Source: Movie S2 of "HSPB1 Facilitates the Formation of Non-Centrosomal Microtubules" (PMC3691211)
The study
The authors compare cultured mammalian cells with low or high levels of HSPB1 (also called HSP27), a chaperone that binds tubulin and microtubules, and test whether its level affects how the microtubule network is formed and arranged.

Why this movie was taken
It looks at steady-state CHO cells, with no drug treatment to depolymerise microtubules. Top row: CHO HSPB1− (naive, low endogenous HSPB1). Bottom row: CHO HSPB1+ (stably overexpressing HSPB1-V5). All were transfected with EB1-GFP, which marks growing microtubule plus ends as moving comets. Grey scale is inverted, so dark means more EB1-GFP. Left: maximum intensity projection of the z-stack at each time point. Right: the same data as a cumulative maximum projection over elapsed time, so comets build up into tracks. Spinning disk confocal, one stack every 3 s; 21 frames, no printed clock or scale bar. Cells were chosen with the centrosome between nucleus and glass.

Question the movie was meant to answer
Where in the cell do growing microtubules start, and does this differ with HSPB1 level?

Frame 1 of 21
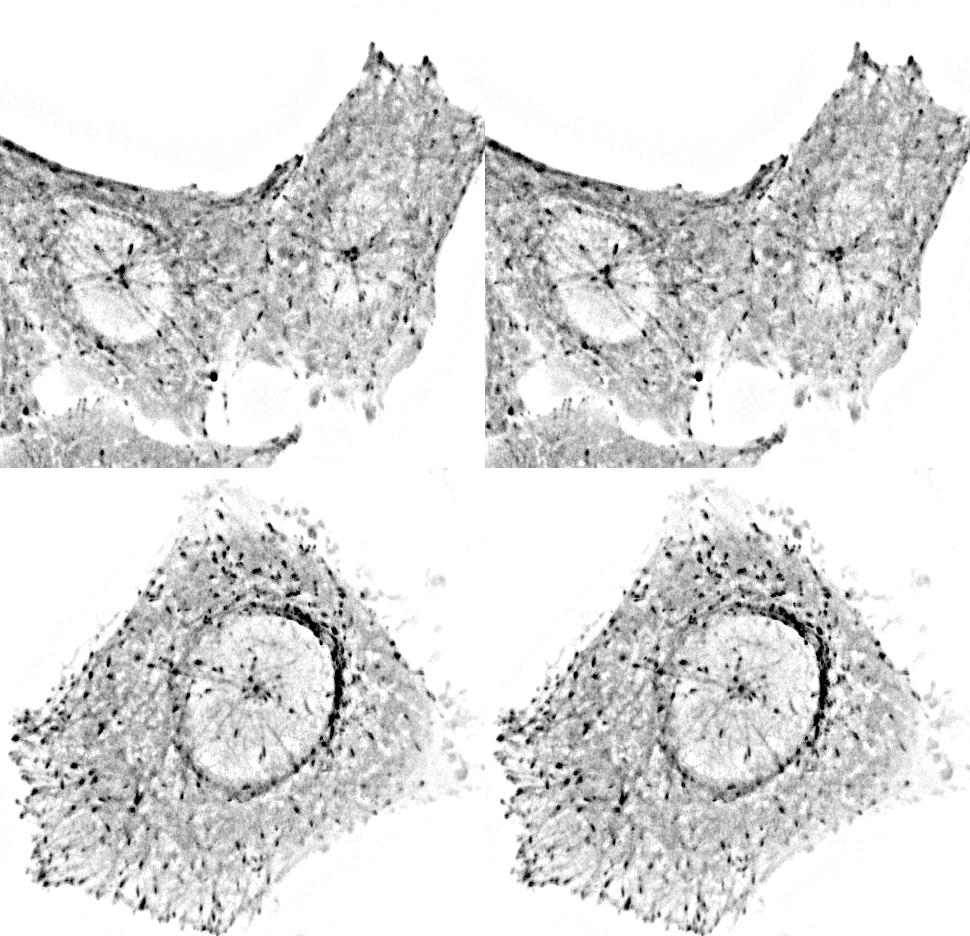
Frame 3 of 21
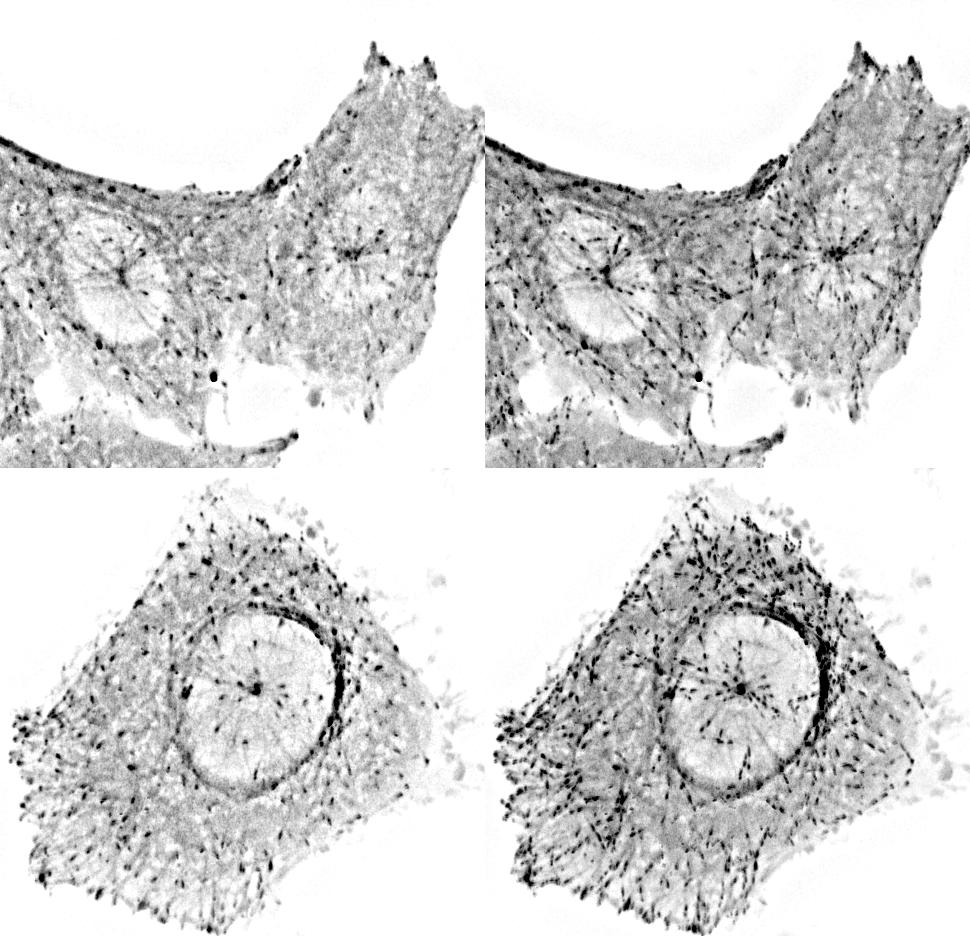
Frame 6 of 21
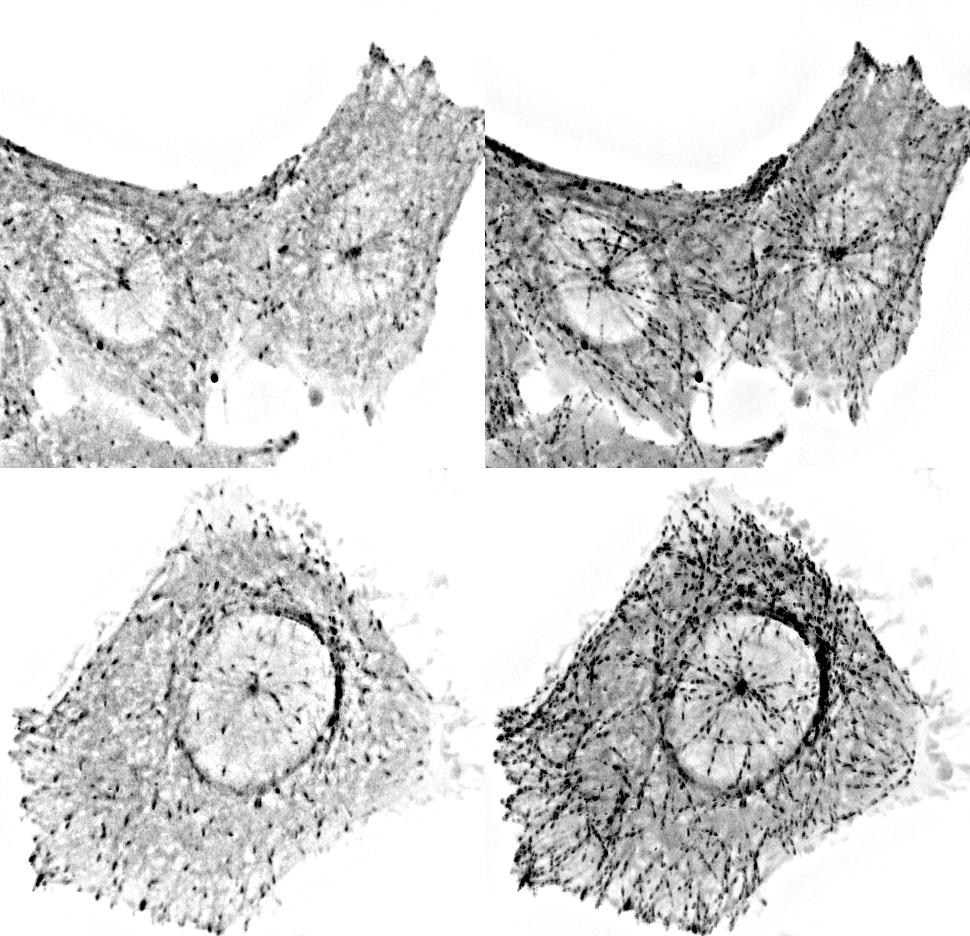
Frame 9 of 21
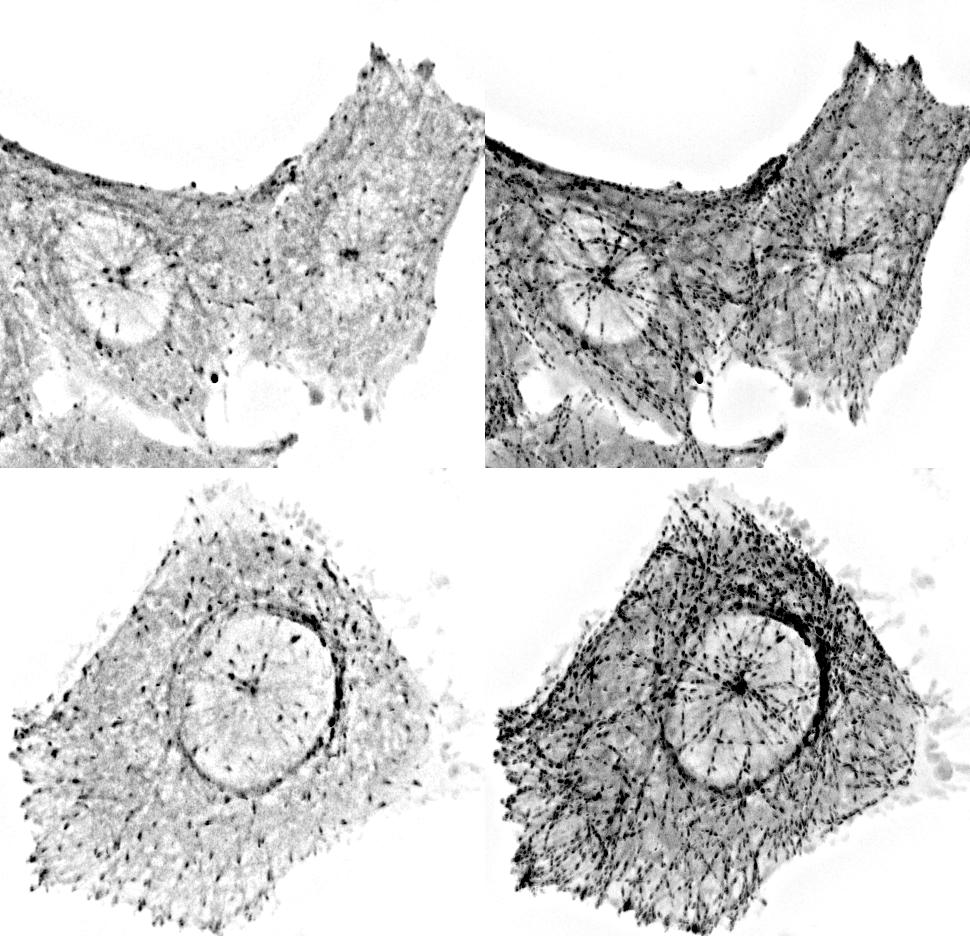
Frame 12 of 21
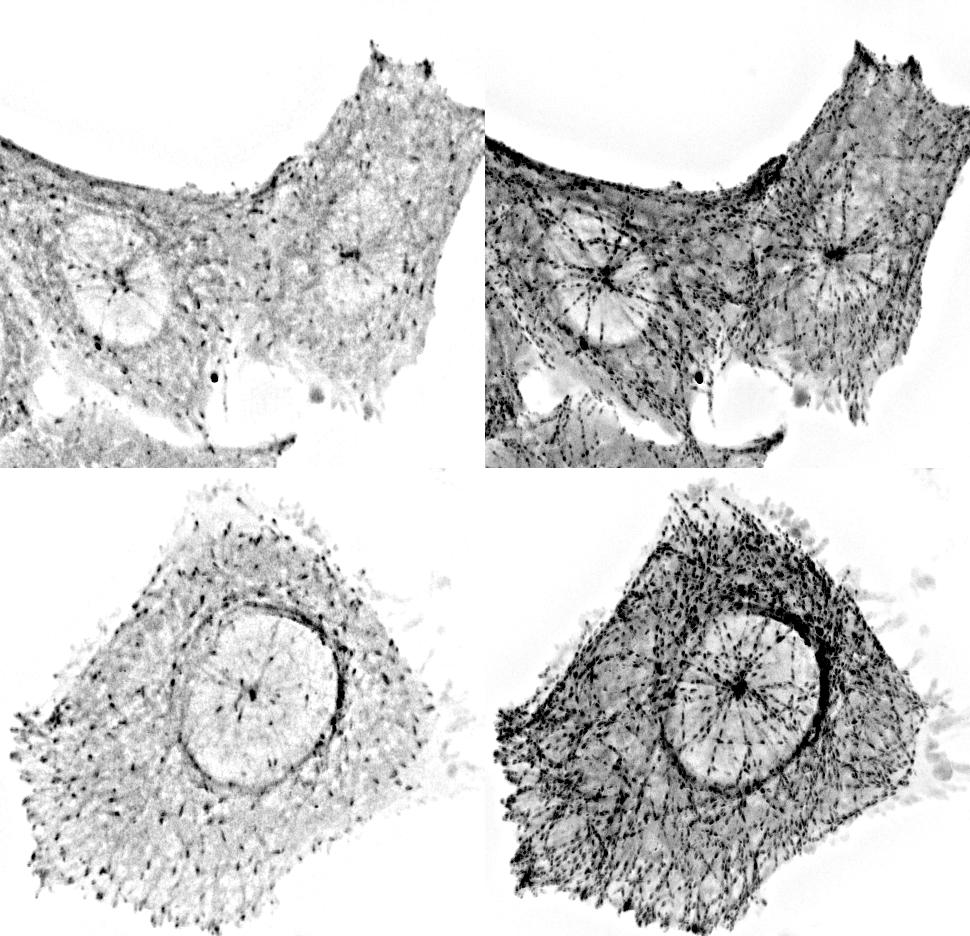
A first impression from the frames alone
One-sided perinuclear EB1 crescent lies next to the most comet-rich cytoplasm, away from the centrosome. Frames: a strong EB1 crescent covers one flank of the nucleus in every single stack while its beads rearrange. The rest of the rim is much weaker. The cytoplasm at the pole beside one end of the crescent fills with tracks early, while the cytoplasm facing its other end stays sparser. Neither HSPB1− nucleus has a comparable crescent. Known: Golgi membranes and the nuclear envelope can anchor or nucleate microtubules in some cell types, and EB1 can bind bundled lattice weakly. Inference: the crescent may be a stable bundle, or a juxtanuclear site (possibly Golgi) that feeds non-centrosomal growth. It could explain much of the HSPB1+ pattern, but one cell cannot link it to HSPB1, and a steep nuclear side wall seen in projection would also darken one flank.

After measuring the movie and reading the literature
Bright EB1 arc hugging one nuclear side
In one of three untreated HSPB1-rich cells, a lasting bundle-like arc of EB1 signal hugs one side of the nucleus beside comet-rich cytoplasm, but the movie cannot show whether new microtubules start there or whether HSPB1 causes it.

The tests that would settle this, single z-planes and tubulin or Golgi stains, cannot be run on these projections. What follows separates what is seen from what is inferred.

Seen, in one of three steady-state HSPB1+ cells: the right to upper-right nuclear flank is up to 4.2 times brighter than cytoplasm just outside it, the rest of the rim 1.3-2.3 times. It is there in every frame and in the minimum over time. 62% of its pixels never drop below mean cytoplasm, against 32% of the remaining rim and 1% of cytoplasm. It is made of parallel strands, some leaving the rim tangentially. It is the strongest part of a complete ring rather than a lone arc, and my rim trace overstates the contrast at upper left.

The cytoplasm beside its upper half is about twice as rich in comets as the opposite and lower sides (41-42 against 17-25 detections per frame per 10,000 pixels). It is not unique: the far left edge reaches 34, and the right pole, also on the crescent side, only 17.

Feeding of the cytoplasm is not established. Track starts favour the crescent side 26 to 7, but shuffled frames give 14-22 to 2-8, and comets injected on the rim were rarely given the correct start. Radial flow just outside the crescent is near zero, but no sector showed outward flow in that band, so this is uninformative. Nucleation there is neither shown nor excluded.

The favoured inference is a perinuclear microtubule bundle carrying EB1-GFP on overlapping lattices and tips. A nuclear wall in projection probably adds to the whole rim; a maximum projection does not add planes, so it should not alone give a fourfold fibrous arc. That argument is inference.

A fainter arc is visible by eye in one of two S3 HSPB1+ cells and in neither HSPB1- cell there. One strong and one faint arc in three cells against none in four nuclei cannot link it to HSPB1, and Fig 3B shows a tubulin-rich band along a naive HeLa nucleus.

The source paper shows this crescent in Fig 4A and the fainter arc in Fig S7, without comment in the passages read. Perinuclear tubulin rings are known in other cultured cells (PMC11639776), and lattice decoration by overexpressed EB1-GFP is known (PMC3520847). The finding is a visible structure of an ordinary kind, useful mainly as a caution: tracks emerging beside it cannot safely be scored as non-centrosomal births.

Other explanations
1) Steep nuclear side wall in projection: about 20% as main cause, likely a contributor. FOR: the whole rim is darker than nearby cytoplasm (1.3-2.3 times; 338 of 360 degrees over twice the median). AGAINST: a maximum projection does not add planes, so a wall alone should not give 4 times the nearby cytoplasm; strands separate from the rim. Needs z-planes; untested. 2) Nucleating or anchoring site (Golgi, nuclear envelope) feeding the cytoplasm: about 7%. FOR: 26 track starts 10-35 px outside the crescent against 7 opposite; crossings at 25 px 14 out, 2 in, against 3 out, 1 in at 15 px inside the rim. AGAINST: shuffled frames give 14-22 starts against 2-8, so most of the excess is comet density; the rim band itself has 4-5 starts against 9. The start test fails its own control: injected rim-born comets got the right start frame in 1-5 of 48, equally badly on both sides. Radial correlation flow 10-45 px outside is z -0.4 (lower part +1.6, upper part -1.5), but no sector showed outward flow in that band, so this null is uninformative; the method did find outward flow inside the nuclear outline (z 2.3-6.1). Net: untested, not excluded. 3) Caused by HSPB1: about 3%. Strong arc in 1 of 3 steady-state HSPB1+ cells, 0 of 4 HSPB1- nuclei; too few, and a naive HeLa cell shows such a tubulin band.

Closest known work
PMC3691211 (opened in passages and figures): same cell in Fig 4A; crescent shown, not described in the passages read. PMC11639776 (opened in passages), the nearest outside paper: perinuclear acetylated-tubulin rings in 1-4% of control MDA-MB-231 cells, 17% with AGK2; same kind of array, but fixed, other cell type, ring not crescent, no EB1 or HSPB1. What is left as new: a live EB1-GFP view of a one-sided arc in 1 CHO cell with about twofold denser comets beside it. PMC3520847 (opened in passages): overexpressed EB1-GFP decorates whole lattices in HeLa; no perinuclear arc in the passages read. PMC4639703 and PMC4113106 (not opened; abstracts only): Golgi as nucleating site; no Golgi marker here.

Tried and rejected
Track starts as evidence of nucleation: shuffled frames reproduce most of the excess and injected comets were started late on both sides. Direction along the rim: only a zero-shift correlation peak. Radial flow outside the crescent: no working positive control in that band; further out (40-74 px) flow is z 2.5 at top left and 2.3 at bottom but 0.0 at the crescent, which does not favour export from it. Automatic seven-nucleus peak comparison: S2 HSPB1+ 4.5, others 2.0-3.2, but several of those peaks are the centrosome or a static spot, so it does not rank rims; one HSPB1- cell (S2 left) also has diffuse perinuclear strands. Saturation and bleaching are not the cause.

